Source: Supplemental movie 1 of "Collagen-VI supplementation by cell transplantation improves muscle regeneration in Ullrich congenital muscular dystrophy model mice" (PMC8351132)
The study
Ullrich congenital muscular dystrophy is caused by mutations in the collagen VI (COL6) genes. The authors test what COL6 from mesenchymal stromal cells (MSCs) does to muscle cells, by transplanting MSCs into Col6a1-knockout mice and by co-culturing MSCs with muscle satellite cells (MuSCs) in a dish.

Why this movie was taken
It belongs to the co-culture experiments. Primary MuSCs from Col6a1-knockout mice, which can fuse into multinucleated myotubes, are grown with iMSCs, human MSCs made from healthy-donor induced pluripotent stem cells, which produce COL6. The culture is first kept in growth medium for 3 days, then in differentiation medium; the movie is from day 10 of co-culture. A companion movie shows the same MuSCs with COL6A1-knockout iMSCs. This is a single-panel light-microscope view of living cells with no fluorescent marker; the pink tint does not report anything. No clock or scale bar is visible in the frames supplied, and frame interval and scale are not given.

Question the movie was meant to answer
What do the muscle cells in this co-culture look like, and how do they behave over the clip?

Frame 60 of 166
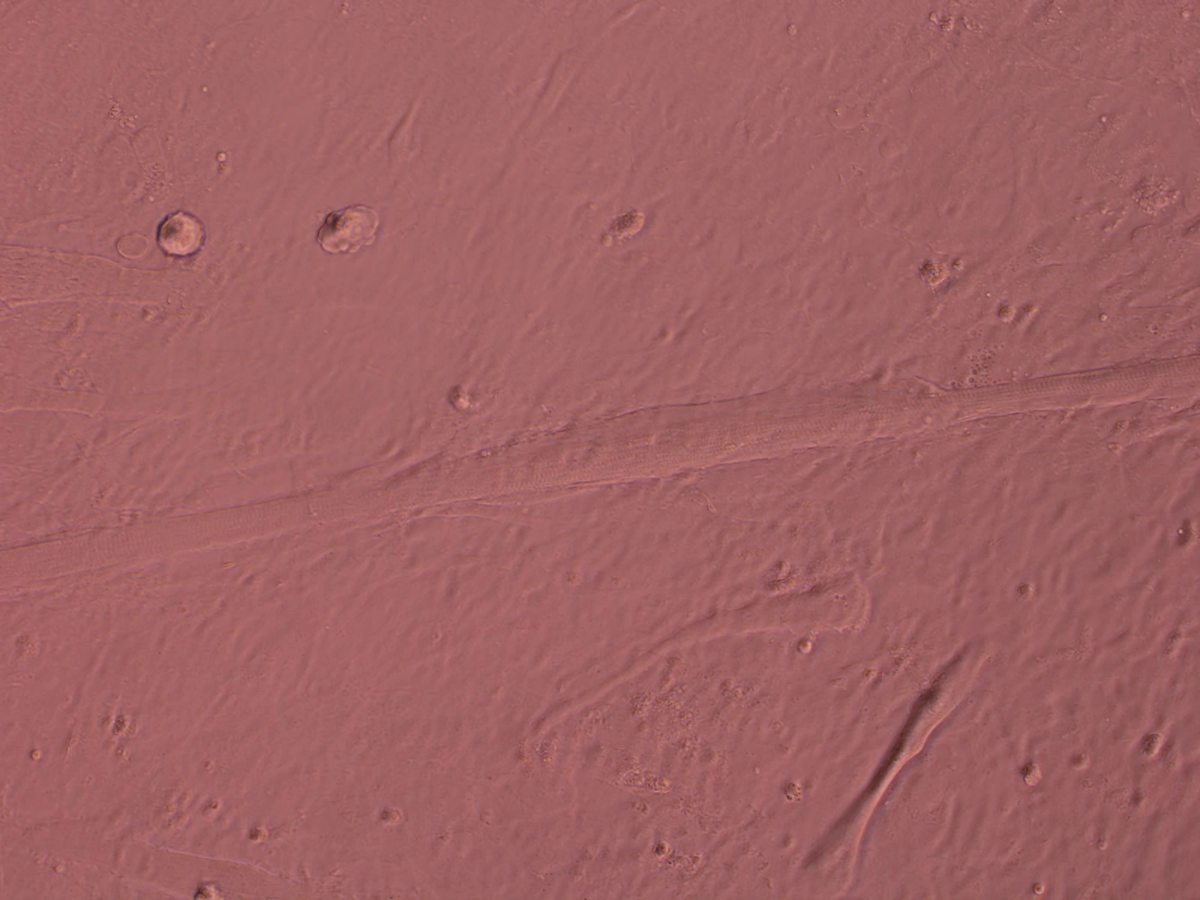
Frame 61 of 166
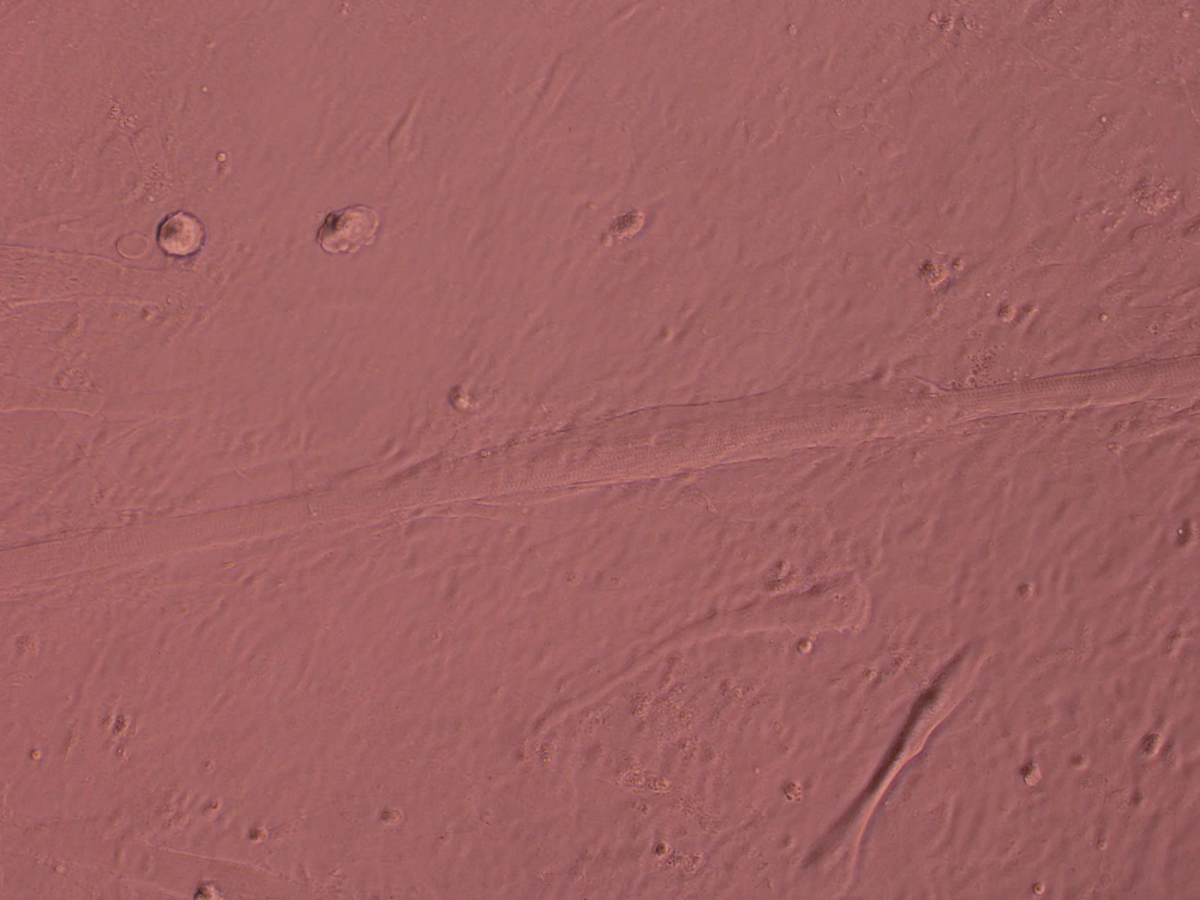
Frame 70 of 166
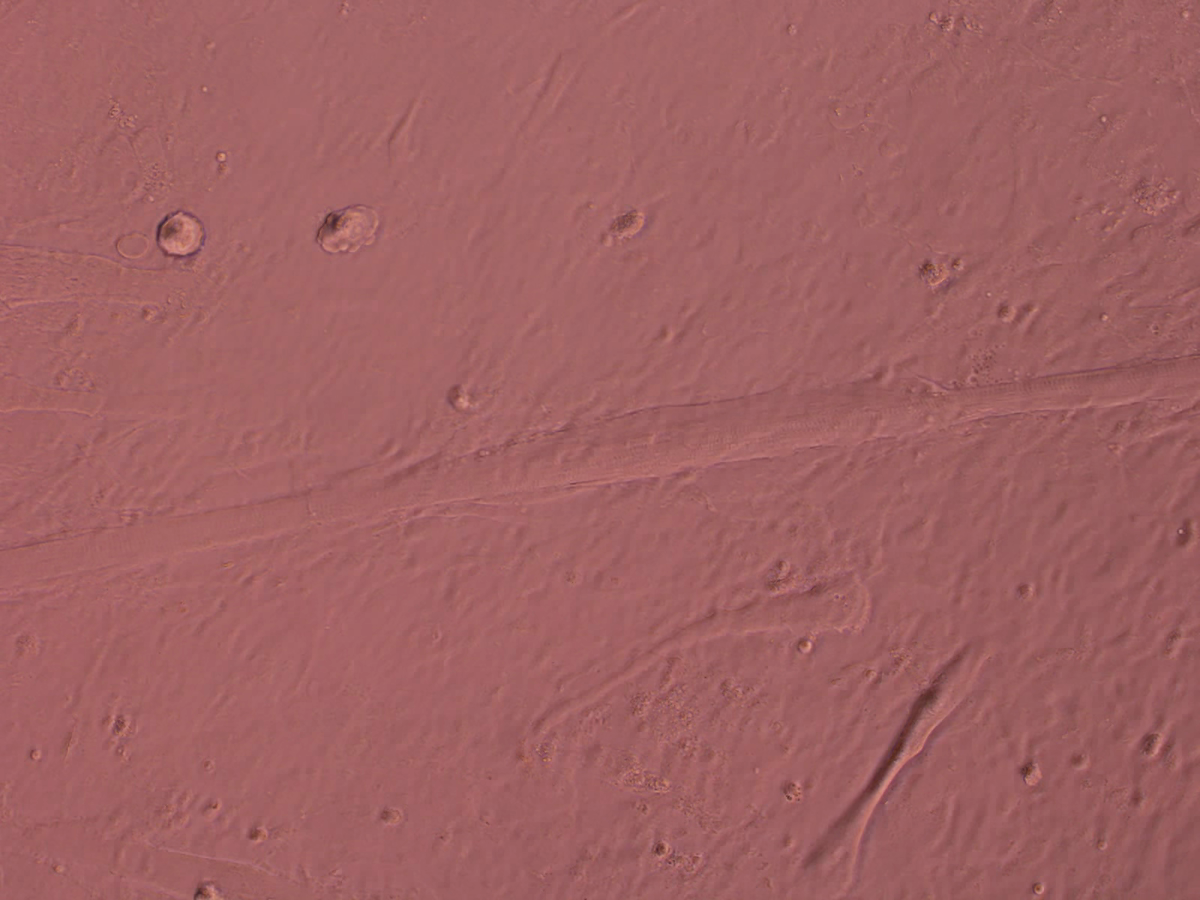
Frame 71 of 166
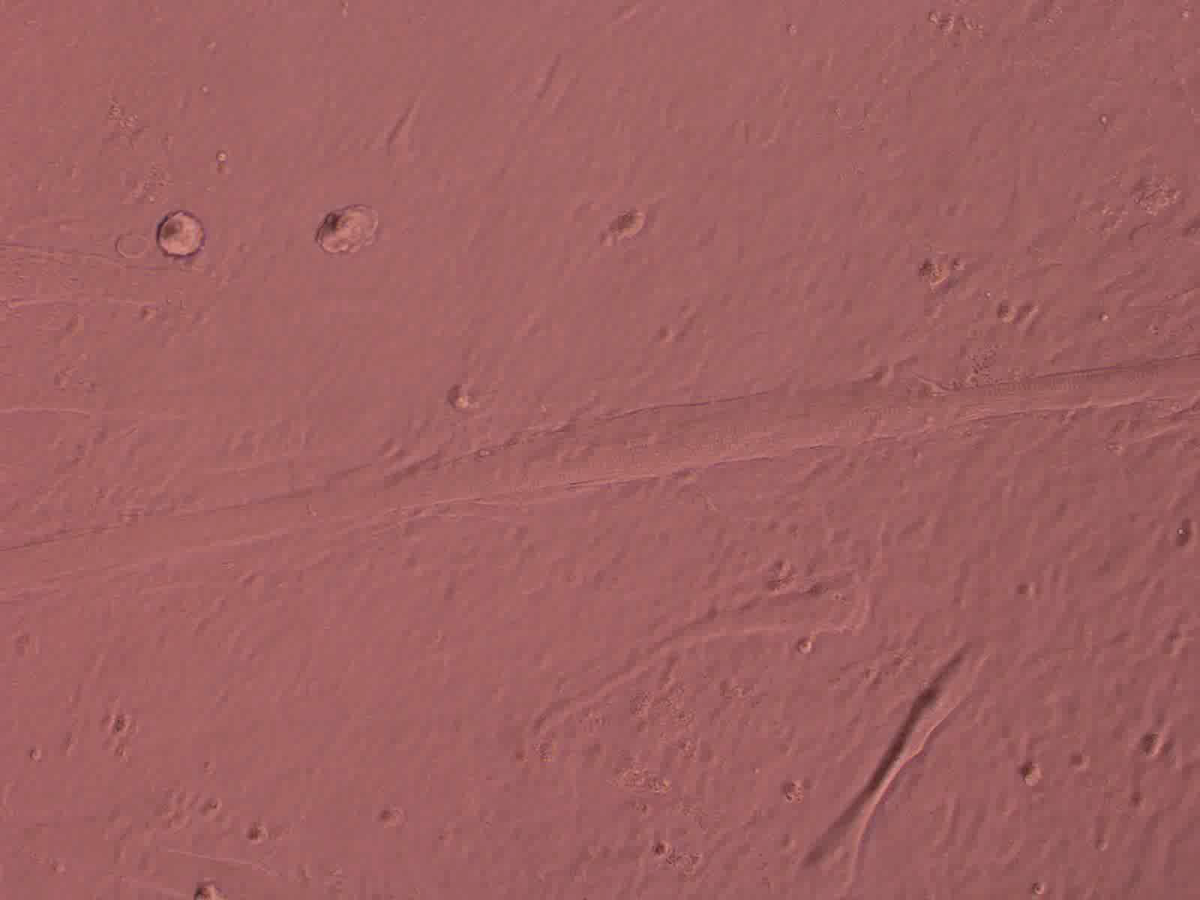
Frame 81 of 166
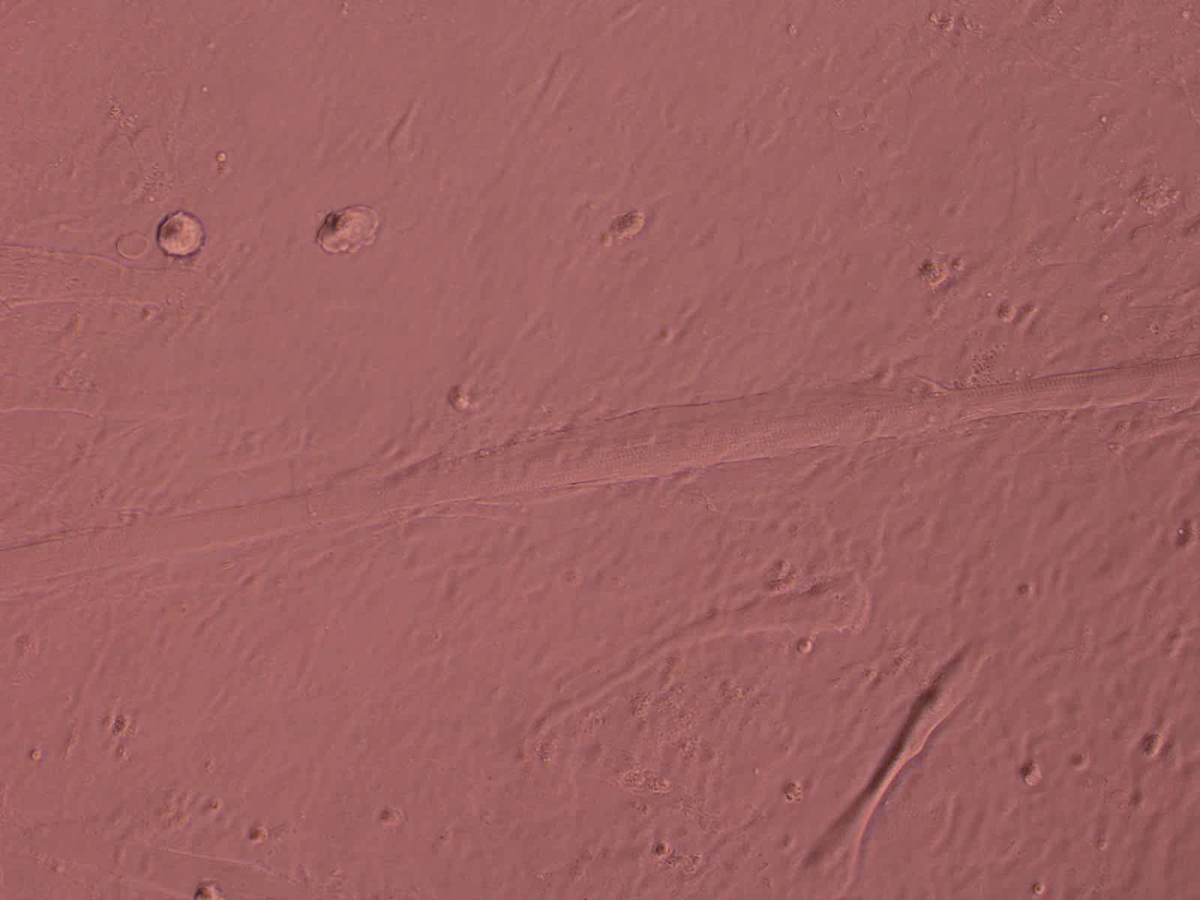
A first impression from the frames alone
Twitch movement dies out at a transverse mark although cross-bands are present on both sides. At frames 88-90 the fibre on the thick side of the mark moves toward the middle, the mark follows slightly, and the banded segment beyond it barely moves. Fast activation along one continuous fibre would be expected to engage the far segment too. The mark may be an end-to-end boundary between two myotubes that have not fused, a firm anchorage to the iMSC layer, or a fold. A boundary would mean that the apparently single syncytium is at least two cells with separate excitability. An anchorage would show where force enters the matrix, which matters for a matrix-linking protein such as collagen VI.

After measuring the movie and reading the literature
Muscle twitch does not stop at the mark
In one twitching cultured muscle fibre the inward pull fades gradually from the thick middle to the thin end with no special drop at a transverse mark, and the banded end beyond the mark, which looked still, shortened slightly in all ten twitches measured.

Not tested, and needed to decide between one cell and two: calcium on both sides, membrane or nuclear stain, dye transfer. The movie offers only motion, in one fibre.

The question was whether a muscle twitch stops at a small transverse mark, as it might where unfused myotubes meet or where a fibre is pinned to its matrix.

The mark is real, with cross-bands on both sides. It covers only part of the fibre's width and the outline runs past it. Frames 88-89 are the contracted state.

During a twitch, thick-side material about 90 px from the mark moves roughly 1 px toward the fibre's middle, the mark about 0.3 px, and material 60 px beyond it hardly at all. That much of the observation stands. But the decline is a ramp, steepest 15-45 px to the thick side. The mark carried the largest local change in 2 of 10 twitches and not in the other 8.

Nor is the far segment inert. Its outer part shortened by 0.25-0.88% in 10 of 10 twitches, against +0.13 +/- 0.17% in 48 control intervals, while the stretch across the mark lengthened in 10 of 10. The layer beside the fibre moved the same way, more weakly, in 9 of 10. Stillness just past the mark is therefore best read as a balance between a strong middle and a weaker end; that the end contracts actively is inferred.

Some measurements are mixed. Averaged over the whole far segment, single-twitch changes are within control scatter. Outward overshoot of the mark followed 7 of 10 twitches. A later far-side peak could be assigned cleanly in only 3 of 10. Near and far strain do not correlate over time, which keeps two coupled cells possible (about 15%).

Drift is negligible and planted shifts are recovered; compression makes several stretches unreliable.

The knockout companion shows no twitching tube, as the authors state, so it cannot test this. The paper reports only sarcomeres and spontaneous contraction; Fig. 6, S8 and S9 show fixed cells and no regional movement.

Nearest known is frog muscle, where early local contraction first stretches neighbouring segments. What is new is only this instance in one cultured fibre.

Commitment: reduced movement beyond the mark is confirmed; a stop at the mark is not; the boundary or anchorage reading is unsupported. This is ordinary non-uniform contraction of an attached fibre.

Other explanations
1. Two unfused myotubes meeting at the mark, separately excitable (~15%). For: a transverse line; near and far strain uncorrelated over time (r = -0.04); mark jump the largest in 2 of 10. Against: no special step in 8 of 10; outline continuous; mark only part-width; outer far end shortens in the same frames in 10 of 10. Untested: calcium, dye, membrane.
2. Focal anchorage at the mark (~8%). For: small movement there. Against: the mark moves about +0.3 px inward and >0.3 px outward in 7 of 10; the steepest change lies 15-45 px to its thick side, where side processes join. Weaker attachment at s~330-360 is possible. Untested: adhesion stain.
3. Codec freezing or smoothing faint detail beyond the mark (~5%). Against: planted shifts recovered, far motion >1 px tracked. It does affect the blocky runs.
Identity of the mark: a fold, nucleus edge or overlying process fits, and a similar line lies just outside the fibre at s~305; inferred, compatible with the best explanation.

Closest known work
Nearest, PMC12143780 (opened): in frog sartorius fibres early local contraction at the end-plate pulls neighbouring particles inward, stretching the segment between them, which later shortens. Same: central contraction stretches the flank. Differs: innervated adult muscle, millisecond wave, no mark. Left as new: only this instance, a gradual fall-off across a transverse mark with outer-end shortening, in one spontaneous cultured fibre.
PMC5593883 (opened): in C2C12 myotubes local depolarisation gives a cell-wide calcium rise in <25 ms, while caged-calcium release stays within ~20 um; no displacement profile.
PMC9378739 (opened, targeted passages only): myotube force from substrate wrinkles; passages seen do not map strain along one tube.
PMC4924097 (abstract only): background.
Searches in checks returned no report of a twitch stopping at a transverse mark.

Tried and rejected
Drift: <=0.10 px. Wide windows diluted by background: replaced by fibre-only windows with off-fibre controls. Frame 88 as reference: it is contracted, so tracking was redone against rest frame 56. Travelling contraction wave to the far end: lagged correlation weak (0.31 at +4 frames), per-event lag 3-8 frames and only 3 of 10 clean, outer shortening already present in twitch frames; no velocity claimed. Band-pitch change as direct strain: too coarse for <1%.

